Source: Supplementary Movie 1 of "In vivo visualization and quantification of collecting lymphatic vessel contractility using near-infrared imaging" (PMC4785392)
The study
The authors develop a way to image and measure the function of collecting lymphatic vessels in living, anaesthetised mice. The flank skin is opened and pinned flat to expose the vessel that runs from the inguinal lymph node towards the axillary region.

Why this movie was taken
It shows the basic preparation. A 6-week-old Prox1-GFP mouse receives 0.5 µL of 10 µmol/L P20D680, a near-infrared (NIR) lymphatic tracer, through a catheter into the inguinal lymph node (the methods give a 15 s infusion). The view alternates between NIR (tracer) and GFP (lymphatic endothelial cells, stronger in lymphatic valves), with increasing magnification, so changes of view are expected. Fluorescence stereomicroscope; both frames supplied are greyscale. The printed clock runs from about 1 s to 6 min 29 s, on average about 1 s per frame; playback is 10x. No scale bar is visible in the frames supplied, and they carry no channel label.

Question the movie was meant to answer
Where does the tracer go after infusion into the node, and what can be seen of the vessel and its valves in each channel?

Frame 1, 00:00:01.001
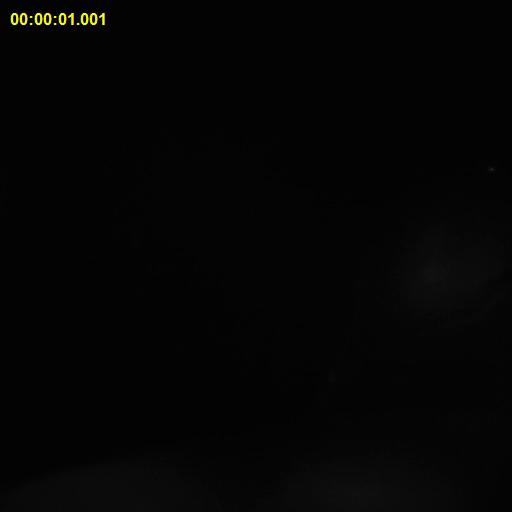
The system is a lymphatic pump and its upstream filter: the inguinal node and the collecting vessel that drains it toward the axilla. Lymph percolates through the node's sinuses and leaves by this efferent vessel. In collecting vessels generally, a muscle coat contracts spontaneously, segment by segment, while paired endothelial leaflets, the valves, shut against backflow. Prox1 maintains lymphatic endothelial identity, so Prox1-GFP marks the vessel lining, most strongly at valves, whereas P20D680 reports the lymph itself. Infusing the node tests whether that fluid drains into the collector and how far it travels. The infusion also adds volume and pressure, so early filling would not by itself prove active pumping.

For now the system looks close to baseline: no tracer-filled vessel can be followed across the exposed flank, and even the strongest signal is barely above black until brightened 16-fold. That darkness suggests the NIR channel before a substantial tracer load has arrived. The diffuse glow to one side may be the node region, but autofluorescence, scattered light or a little early tracer could all produce it; the broader glows at the lower edge are probably body tissue. A faint oblique line with small spots is too weak to call a vessel with valves. One frame cannot show contraction or flow.

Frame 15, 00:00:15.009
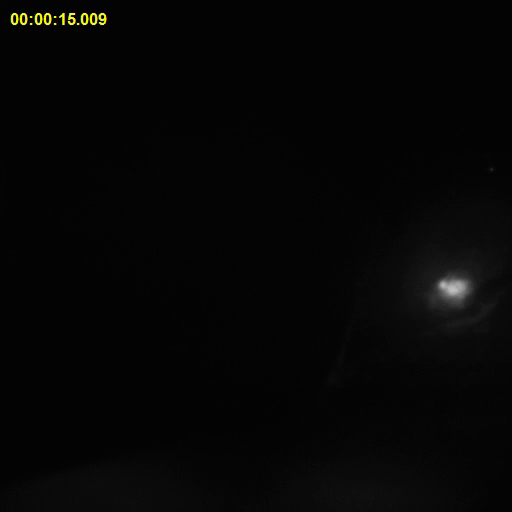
The inguinal node is now taking up its first visible tracer load. Until about 13 s the node region held only its weak, steady glow; within the next two seconds a compact, uneven bright focus appeared inside it. The tissue at the lower edge did not brighten with it, so this is local P20D680 delivery rather than a change of channel or exposure. That supports placing the node here, and the flat glow beforehand was probably background rather than early tracer.

So abrupt a rise fits fluid pushed in through the catheter. The lumpy outline may reflect sinuses filling unevenly around the tip, though a small pool in or beside the node would look similar.

The collector has not clearly filled. A curved band beside the focus and the oblique line are slightly more visible, but scattered light from the node could explain both. No tracer front or contraction can be seen yet.

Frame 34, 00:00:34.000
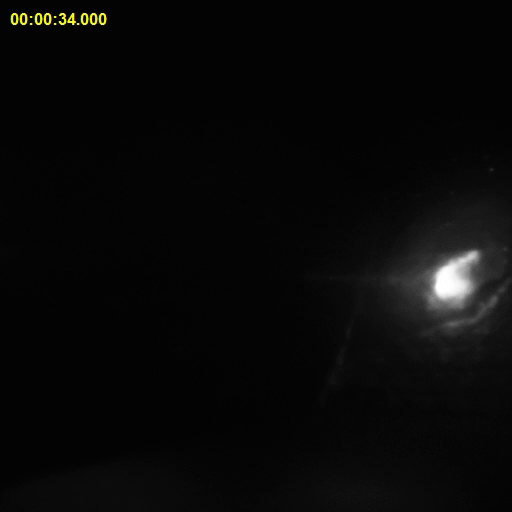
The node is filling with tracer-laden lymph and has probably begun to empty it into the efferent collector. Filling comes first and fast: between 15 and 21 s the P20D680 focus enlarges and sends out a narrow arm, which then changes little in shape. So sharp an outline suggests tracer confined to sinuses rather than diffusing evenly through the node, though tracer tracking back along the catheter could look similar.

Outflow appears later. At about 28–31 s a faint, thin line emerges from the opposite side of the node, and by 34 s it reaches roughly three focus-widths across the flank. Camera smear from the bright node is possible, but the node was already intensely bright about ten seconds earlier without it, so collector filling fits better. Infusion pressure could drive this; no contraction is visible.

The curved band and oblique line brighten in place alongside the node, without an advancing front, which still favours scattered light.

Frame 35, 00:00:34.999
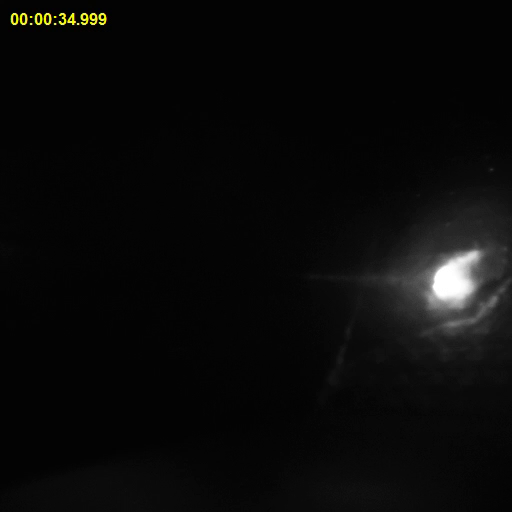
The node receives a second surge of tracer and keeps passing it into the efferent collector, but over this second the visible segment gains signal without getting longer. The thin line brightens and sharpens along its length while its far end stays in place, as it has for about two seconds. That fits more P20D680 entering an already reached segment, rather than a front moving on. Its end could be a closed valve, a deeper stretch of vessel or simply the limit of detection; no valve or wall movement is visible to decide.

The halo around the node gains about a quarter in one second after roughly ten seconds of near-plateau, and the curved band and oblique line brighten with it, while the tissue at the lower edge barely changes. A stronger node source scattering light nearby explains this better than a change in exposure, and may add to the line's gain too. So abrupt a rise suggests that more fluid is still being pushed in, or that a blocked part of the node has just opened, rather than tracer merely spreading after a 15 s infusion ended.

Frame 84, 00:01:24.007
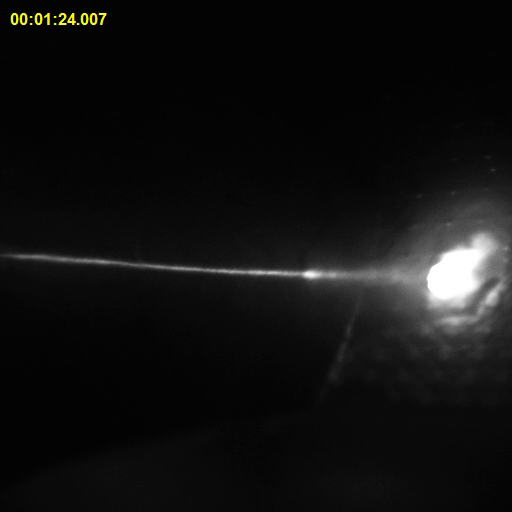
The efferent collector fills along its whole visible course toward the axilla, and it is already pumping. P20D680 passes the point where the line had ended at 36–37 s, crosses about a fifth of the field by 40 s, then advances more slowly and in steps, pausing at about 40–42 s and again at 46–48 s. Its faint leading end leaves the field between about 55 and 66 s, after which the vessel mainly brightens as more concentrated lymph follows.

The segment beyond the earlier stopping point fills over several seconds and then abruptly loses part of its tracer, at about 45, 51, 57, 63, 70 and 78 s. Its losses are followed within a second or so by filling of the next segment, at least for the first four strokes, so wall muscle is probably handing lymph on toward the axilla. The second segment begins where the front paused at 40–42 s. Nearby tissue does not fluctuate this way, so focus or breathing cannot explain it. Infusion pressure may still help.

A short bright swelling persists at the first stopping point and stays steady while the vessel on both sides fluctuates. It is probably a valve sinus, which may have briefly held back filling. The node focus also enlarges, and a rounded lobe forms at the tip of its arm by 68 s. The oblique line shows no comparable filling.

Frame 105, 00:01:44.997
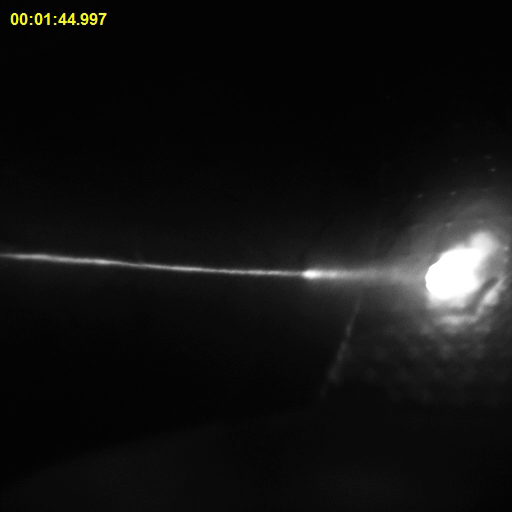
The node and its efferent collector stay loaded with P20D680, and the collector works as a chain of separate pumping segments. The segment axillary to the bright swelling fills slowly and then loses about a third of its tracer within two or three seconds, with strokes starting at about 84, 93 and 101 s. Such strokes came every 6 s at first and every 8–9 s now. The next segment toward the axilla empties on its own schedule, at about 86, 93 and 100 s, and the stretch beside the node on another.

The border between the first two segments lies about a fifth of the field beyond the swelling, where the tracer front had paused. Sharp borders between segments with different timing suggest valves or breaks in muscle coupling there. The swelling itself changes by only a few per cent while both neighbours pulse, which argues against a travelling bolus and fits a fixed widening such as a valve sinus, though no leaflets are resolved.

Small focus shifts also occur, probably with breathing, but they would affect neighbouring segments together rather than in different phases. The node's bright focus changes little, so it probably acts as a reservoir. The pulses show lymph moving in and out of segments; they do not measure net flow.

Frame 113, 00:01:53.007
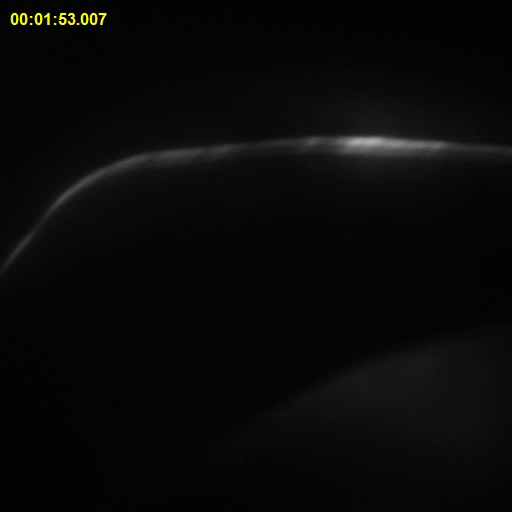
The collector has delivered P20D680 well beyond the first field of view, and the tracer has stayed inside a single vessel. The view is being moved toward the axilla at unchanged magnification, so the node leaves the field while the same vessel is followed downstream; the changing view is not flow. About two-thirds of a field farther on, the collector is still lit as it rounds a bend and leaves the field, so the tracer front lies somewhere beyond.

A long bright stretch with a soft halo, already at the edge of the earlier view, keeps its distance from the probable valve sinus. It is therefore fixed, probably a wider or shallower segment holding more tracer, with scattered light making the halo, though slight leakage is not excluded. The dimmer vessel beyond it may carry more dilute lymph, or be narrower or deeper.

The final broadening and dimming is motion smear, not dilation. Each stretch stays still too briefly to follow a stroke here.

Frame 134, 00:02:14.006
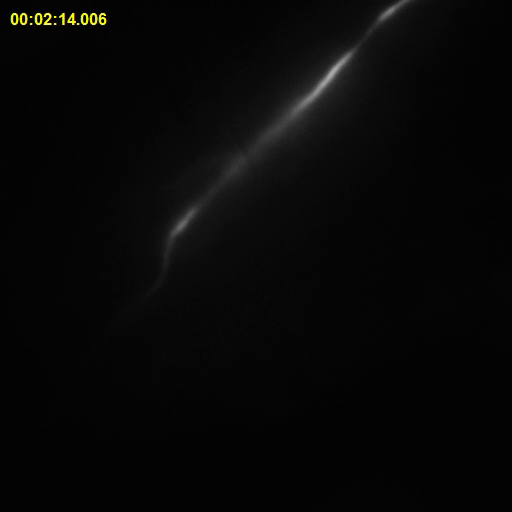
The efferent collector pumps here too, and a load of lymph can be followed from one stretch to the next toward the axilla. A short segment upstream of the sharp elbow is pinched and nearly empty of P20D680 at about 2:07–2:08, filled and continuous at 2:10–2:11, and pinched again at 2:14. The same site looked narrowed at about 2:00 and filled at 2:03, so the strokes come about 7 s apart.

As the upstream segment empties, the stretch just beyond it is brightest at 2:06; the vessel farther on peaks at about 2:07–2:08 and the elbow at 2:09–2:10, while the stretch behind has faded. Because the elbow stays put, panning cannot explain this. Muscle in the wall probably squeezes lymph into the next segment, then relaxes to let it refill. The sequence favours forward transfer, though backflow cannot be measured and neither muscle nor valves are marked.

Beyond the elbow, the collector fades toward the axilla. Its end barely advances after 2:07, so the vessel probably dives deeper, though a dilute or stalled tracer front would look similar. A faint curved thread beside the collector brightens slightly with the elbow; it could be a side branch holding a little tracer, or tissue lit by scattered light. The thin dark line crossing the collector is probably a hair or an overlying fibre or vessel, rather than a valve.

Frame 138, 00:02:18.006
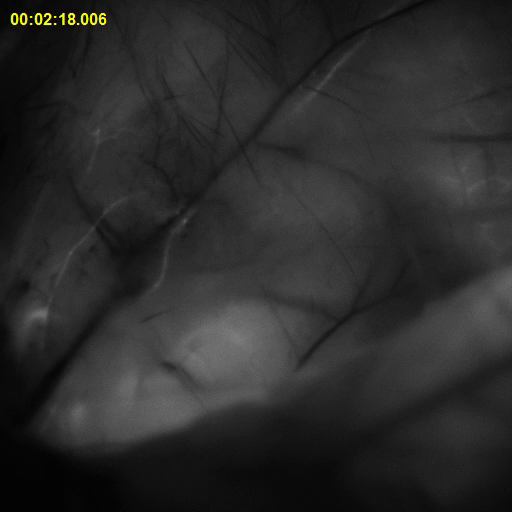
The view has switched to GFP, so Prox1 now reports the lymphatic lining rather than the lymph inside it; the sudden loss of the bright column is not emptying. The framing is unchanged, and two Prox1-GFP stretches, around the elbow and along the brighter upstream segment, match the P20D680 path. Tracer is therefore inside an endothelium-lined collector.

The collector runs beside a broad dark vessel, probably a blood vessel whose haemoglobin absorbs GFP light. Between the two stretches GFP is lost alongside this vessel, where NIR still showed tracer, consistent with NIR passing better through blood and tissue. Past the elbow, GFP also disappears at its edge, supporting the idea that the collector goes deeper there rather than a stalled front.

Other thin GFP lines show no clear tracer along their length, so they are probably lymphatics outside this drainage route. One exception is possible: the curved line across the dark vessel ends close to where the faint NIR thread began, so a little tracer may have entered a side branch. The broad glow is probably tissue autofluorescence. A small bright spot near the elbow could be a valve, but leaflets are unresolved, and this one moment cannot show a stroke.

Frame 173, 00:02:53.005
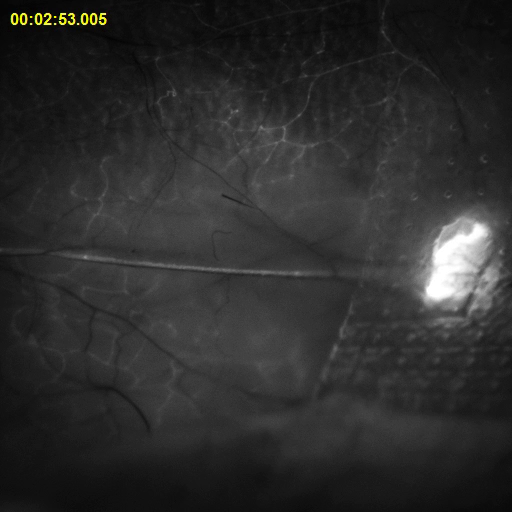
The lymphatic system shows two kinds of vessel here: one long collector leaving the node, and branching networks on both sides. The view has been moved back upstream in GFP, so Prox1 still reports lymphatic lining, not lymph. The GFP line follows the route P20D680 took, confirming an endothelium-lined conduit, but fades just short of the node, probably under overlying tissue. It runs beside the dark vessel and is briefly interrupted where that vessel crosses it, probably by blood absorbing the light.

A short, bright Prox1-GFP focus sits on the collector just where the tracer front stopped and the steady swelling formed. Valve endothelium is known to be rich in Prox1 (PMC10915029), so this strengthens the case that the swelling is a valve sinus separating two pumping segments; leaflets are not resolved. A second strong focus lies near the blood-vessel crossing.

The node glows intensely as a whole. Its sinuses are known to be lined by lymphatic endothelium, so dense Prox1-GFP is plausible, although autofluorescence may contribute and saturation hides structure. The fine networks look like skin lymphatics; they carried no visible tracer, which fits delivery downstream of them. The earlier oblique line was probably the edge of the textured sheet near the node, not a vessel. The collector is too thin in this view for a wall stroke to be resolved over the few steady seconds.

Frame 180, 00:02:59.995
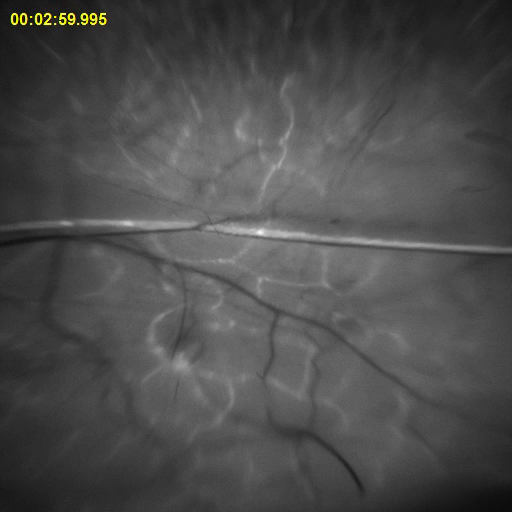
The collecting lymphatic is starting to show its segmented design: a continuous Prox1-GFP lining with a few short, much brighter foci. One lies just on the node side of the blood-vessel crossing and two lie farther toward the axilla; the one at the former tracer swelling is farther back, toward the node. The focus beside the crossing keeps its place on the wall as the view pans downstream and then magnifies, so it is part of the vessel. Because lymphatic valve endothelium is known to express more Prox1, these foci are probably valves, which would divide the collector into pumping units; an oblique or folded wall could look similar, and no leaflets are resolved.

The collector's taper at the crossing also stays fixed, which fits blood absorbing the GFP light rather than muscle constriction. The apparent widening comes from magnification, not dilation.

Beside the collector, fine lymphatics loop around a bright spot, perhaps a nipple or another skin structure. While the view moves and magnifies, wall strokes cannot be followed.

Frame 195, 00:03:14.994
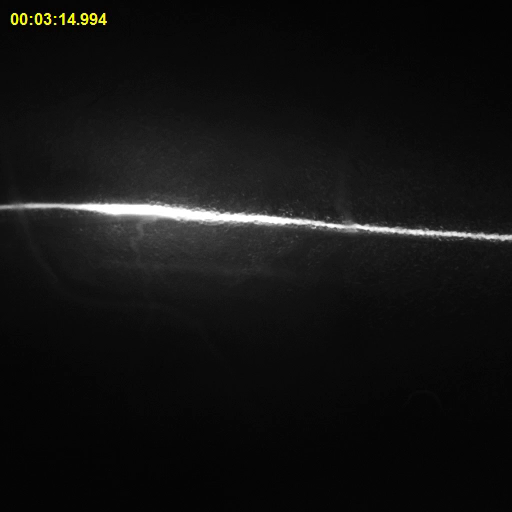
The collector is pumping and holds an uneven column of lymph, with the most heavily loaded stretch roughly fitting one pumping unit. While the view is steady in GFP, the Prox1-GFP wall between the two foci on the axillary side of the blood-vessel crossing is wide at 3:07, about a sixth narrower at 3:10 and wide again by 3:12, while the stretches on the node side change little. That is probably one contraction and refilling.

By 3:15 the channel is NIR with nearly the same framing, so P20D680 can be compared with the wall. The fullest tracer stretch starts next to a Prox1-GFP focus on the axillary side of the crossing and tapers toward the focus on the node side; beyond the axillary focus, in the stretch that had just contracted and refilled, the column is abruptly thinner. Probable valves may therefore bound the filled segment, although a fixed difference in calibre or depth would look similar, and leaflets remain unresolved.

Tracer runs broad and unbroken through the crossing, supporting the view that blood hid the GFP there rather than muscle narrowing the vessel. The surrounding Prox1-GFP networks show no clear filling, so lymph appears confined to the collector. Faint side threads mostly follow blood vessels, probably lit by scattered light.

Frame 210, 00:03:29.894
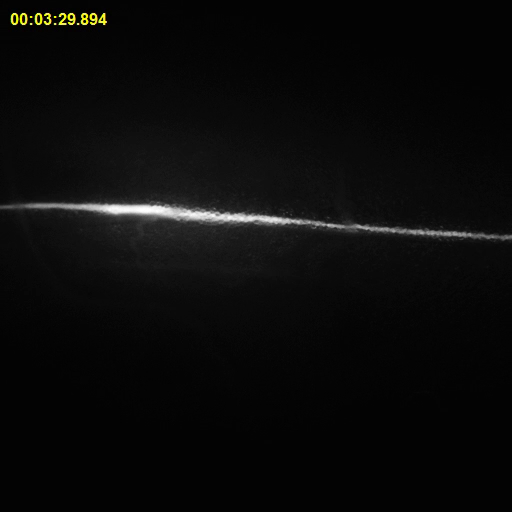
The collector keeps stroking on either side of its fullest stretch while that stretch stays nearly steady. The short segment just axillary to the core is fullest at about 3:18, 3:24 and 3:29, and thin between, losing over a third of its tracer in a stroke; the next segment toward the axilla does the same about a second earlier. The stretch nearest the node swings more weakly. Strokes recur roughly every 5–6 s and never break the column, so emptying is partial.

Between about 3:20 and 3:21 the whole collector, its halo and the surrounding tissue dim together by about half. A lower exposure or illumination fits this better than tracer washing out or muscle narrowing the vessel, and the strokes before and after it are separate from that step.

With less saturation, the collector shows a smooth, bright core in the fullest stretch, then a dimmer, granular course toward the node. The tiny rounded outlines there are probably adipocytes over or around the vessel, bending and scattering light from the lymph; tracer clumps or leakage would be less likely to keep this arrangement. The core may be a wider segment near a probable valve, but fat cover and depth could also shape it. The abrupt axillary step noted earlier was partly saturation and partly a segment caught between fillings.

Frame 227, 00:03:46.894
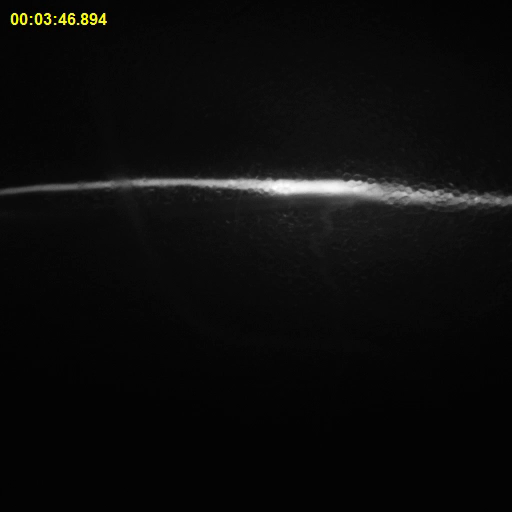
The collector is pumping, and neighbouring segments stroke about a second apart. The vessel around and beyond a faint crossing thread is full at about 3:39 and 3:45 and thin at 3:41–3:42 and 3:47; the stretch just axillary to the bright core is full at about 3:40 and 3:46 and thin at 3:43. Both repeat every 5–6 s, with the farther segment leading. At 3:41, 3:44 and 3:47 this offset makes one look full while the other is thin, but it is a short lag rather than true alternation. Nearby fat cells stay equally sharp between 3:41 and 3:44, so a focus shift is unlikely.

Muscle is probably squeezing each segment in turn. A lead on the axillary side could mean that the contraction itself spreads back toward the node, as lymphatic contractions are known to do in other vessels (PMC12148206), while lymph still moves forward if valves hold. No leaflets are seen, and net flow cannot be judged.

The core hardly changes. Its larger size reflects magnification, and the final overall dimming is probably lower exposure, not washout.

Closely packed, rounded outlines now resolve over the node-side stretch, strengthening the adipocyte explanation for its granular tracer signal. P20D680 still appears confined to the collector.

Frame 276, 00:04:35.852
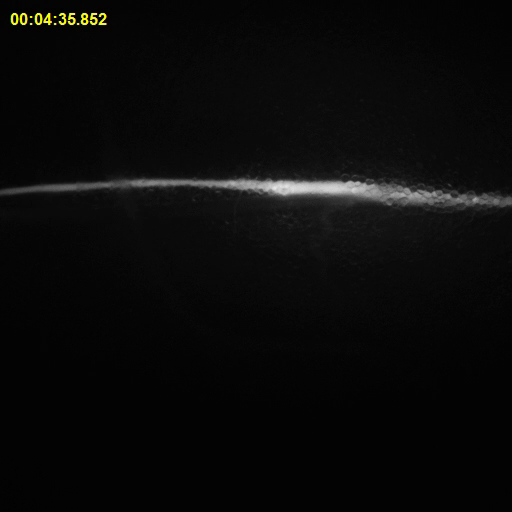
The collector pumps regularly throughout this stretch. The segment just axillary to the core narrows nine times between about 3:53 and 4:35, one stroke every 5.2 s or so, about 11–12 per minute. Its tracer column thins by up to about 30% in width each time and then refills. The segment beyond the crossing thread keeps the same rhythm and leads it by about a second, in stroke after stroke, so the two are coupled. The strokes start near the thread and reach the edge of the core last, which suggests that the contraction spreads toward the node here.

The core behaves differently: it widens and slims by only about a tenth, roughly every 9 s. Either it has a slower rhythm of its own or it is passively stretched as its neighbours fill and empty.

More slowly, the core and the segments axillary to it lose roughly a tenth or more of their brightness. Dilution by tracer-poor lymph arriving from the node is plausible, but photobleaching under continued illumination would look much the same, so this is not proof of clearance.

Individual rounded outlines stand out over the node-side stretch and around the core's axillary end. They hold their places while lymph moves beneath them, which further favours adipocytes over tracer clumps. No growing halo suggests leakage.

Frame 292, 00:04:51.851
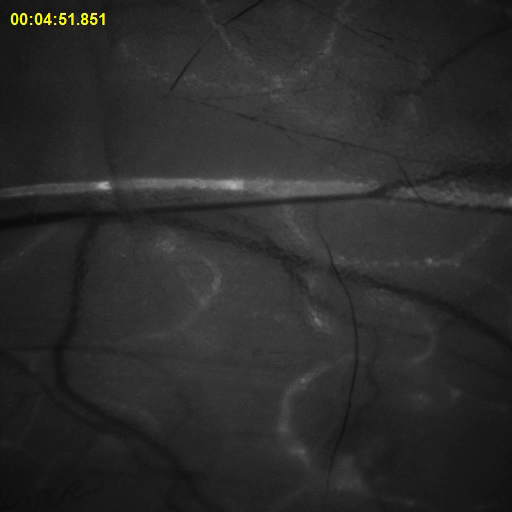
The collector's wall now explains some of its pumping pattern. In NIR the P20D680 column keeps stroking every 5 s or so until about 4:47 without breaking; by 4:52 the channel is GFP at nearly the same framing, so Prox1-GFP can be matched to that lymph column. One short, intense focus lies by the faint crossing thread and another just axillary to the tracer core. The two segments that stroke about a second apart therefore meet at the first focus, and the second marks where the strong strokes stop and the steadier core begins. Borders of behaviour at Prox1-bright foci strengthen the case for valves between pumping units, although leaflets are not clearly resolved.

The Prox1-GFP wall looks clearly wider than the tracer column axillary to the core but nearly matches it at the core. Since the axillary segment changes width with each stroke, one wall moment cannot be matched to one tracer moment; tracer may also fade toward the thin edges of the lumen.

The node-side stretch is granular in GFP too, further favouring overlying adipocytes over tracer clumps. Surrounding fine lymphatics carried no clear tracer, so drainage still appears confined to the collector.

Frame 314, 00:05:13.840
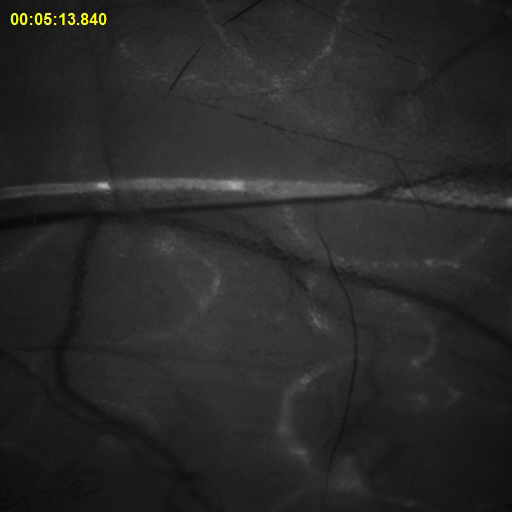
The collector's wall is visibly contracting in GFP. Beyond the crossing thread the Prox1-GFP wall is wide at about 4:53, 4:58, 5:03, 5:08 and 5:13 and about a quarter to a third narrower between, one stroke every 5 s, the rhythm seen in the lymph column before the switch. The segment between the two foci follows about a second behind and narrows by about a fifth. The wall over the former tracer core stays nearly still, and the neighbouring blood vessel keeps its position, so tissue movement cannot explain the strokes. Wall and lymph, seen at different times, thus agree that the vessel itself squeezes.

The two foci stay at fixed places on the wall, as expected of valves rather than passing folds. The one beside the thread shows two short arms; at 5:13–5:14, as the far segment reaches full width, it brightens and the gap between the arms fills in. That may be leaflets meeting, but the arms are only just resolved.

Even at its narrowest, the wall between the foci is about as wide as the widest tracer column recorded there. Contraction alone therefore does not explain the mismatch; tracer thinning toward the edges of a rounded lumen, or filling only part of it, would.

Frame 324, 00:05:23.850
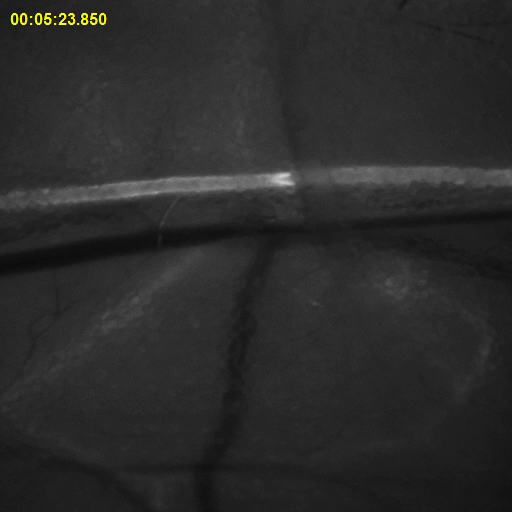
The collector now reveals the valve architecture that makes its pumping directional. The view follows the vessel toward the axilla in GFP and then magnifies. Once refocused, the Prox1-GFP focus beside the crossing thread resolves into a small V whose arms spread toward the node and converge toward the axilla. Lymphatic valve leaflets are known to attach upstream and meet downstream, so this is probably a paired valve oriented to let lymph leave the node and resist backflow. It strengthens the valve interpretation of this focus, although one sharp view cannot show whether it is open or closed.

The collector's edges outshine its centre just axillary to the valve, as expected for a thin endothelial lining around a lumen. The GFP gap on the valve's node side lines up with the dark crossing band, so attenuation by overlying tissue or blood is likelier than missing endothelium. No contraction stands out; the wider-looking wall reflects magnification.

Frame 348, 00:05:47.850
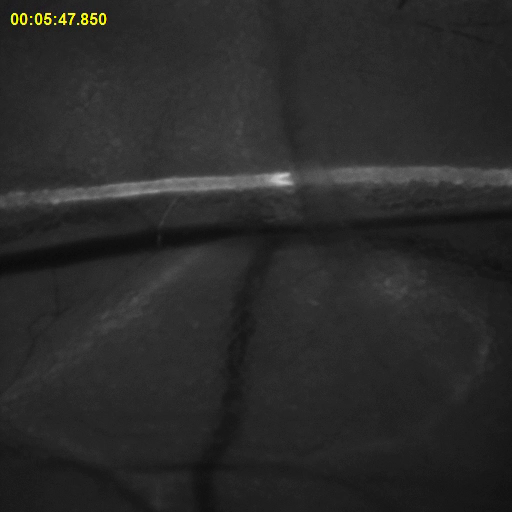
The collector now shows the whole pump at work: the wall contracts about every 5 s and the valve shuts as it does so. The Prox1-GFP segment just axillary to the valve is broad at about 5:27, 5:32, 5:37, 5:41 and 5:46 and about 30% narrower between. As it narrows, its two edges draw together and brighten, as expected when the same endothelium is packed into a smaller profile. The node-side segment narrows by about a fifth and reaches its full width roughly a second later. The adjoining blood vessel keeps its width, so tissue shift is unlikely.

For most of each cycle the valve is a V with a dark gap between its arms. At 5:33, 5:42–5:43 and 5:47 the gap disappears and a bright bar fills it, then the V returns by the next second. Nearby texture stays sharp, so this is not blur. Each time, the axillary segment has just begun to narrow while the node-side one is close to full. That is when pressure should be higher downstream, and lymphatic leaflets are known to overlap under such a gradient (PMC10915029), so this is most likely the valve closing against backflow. It reopens as the node-side segment empties and the axillary one refills.

Not every stroke was caught with the valve shut, probably because closure is brief against one view per second. GFP shows wall and leaflets, not the lymph.

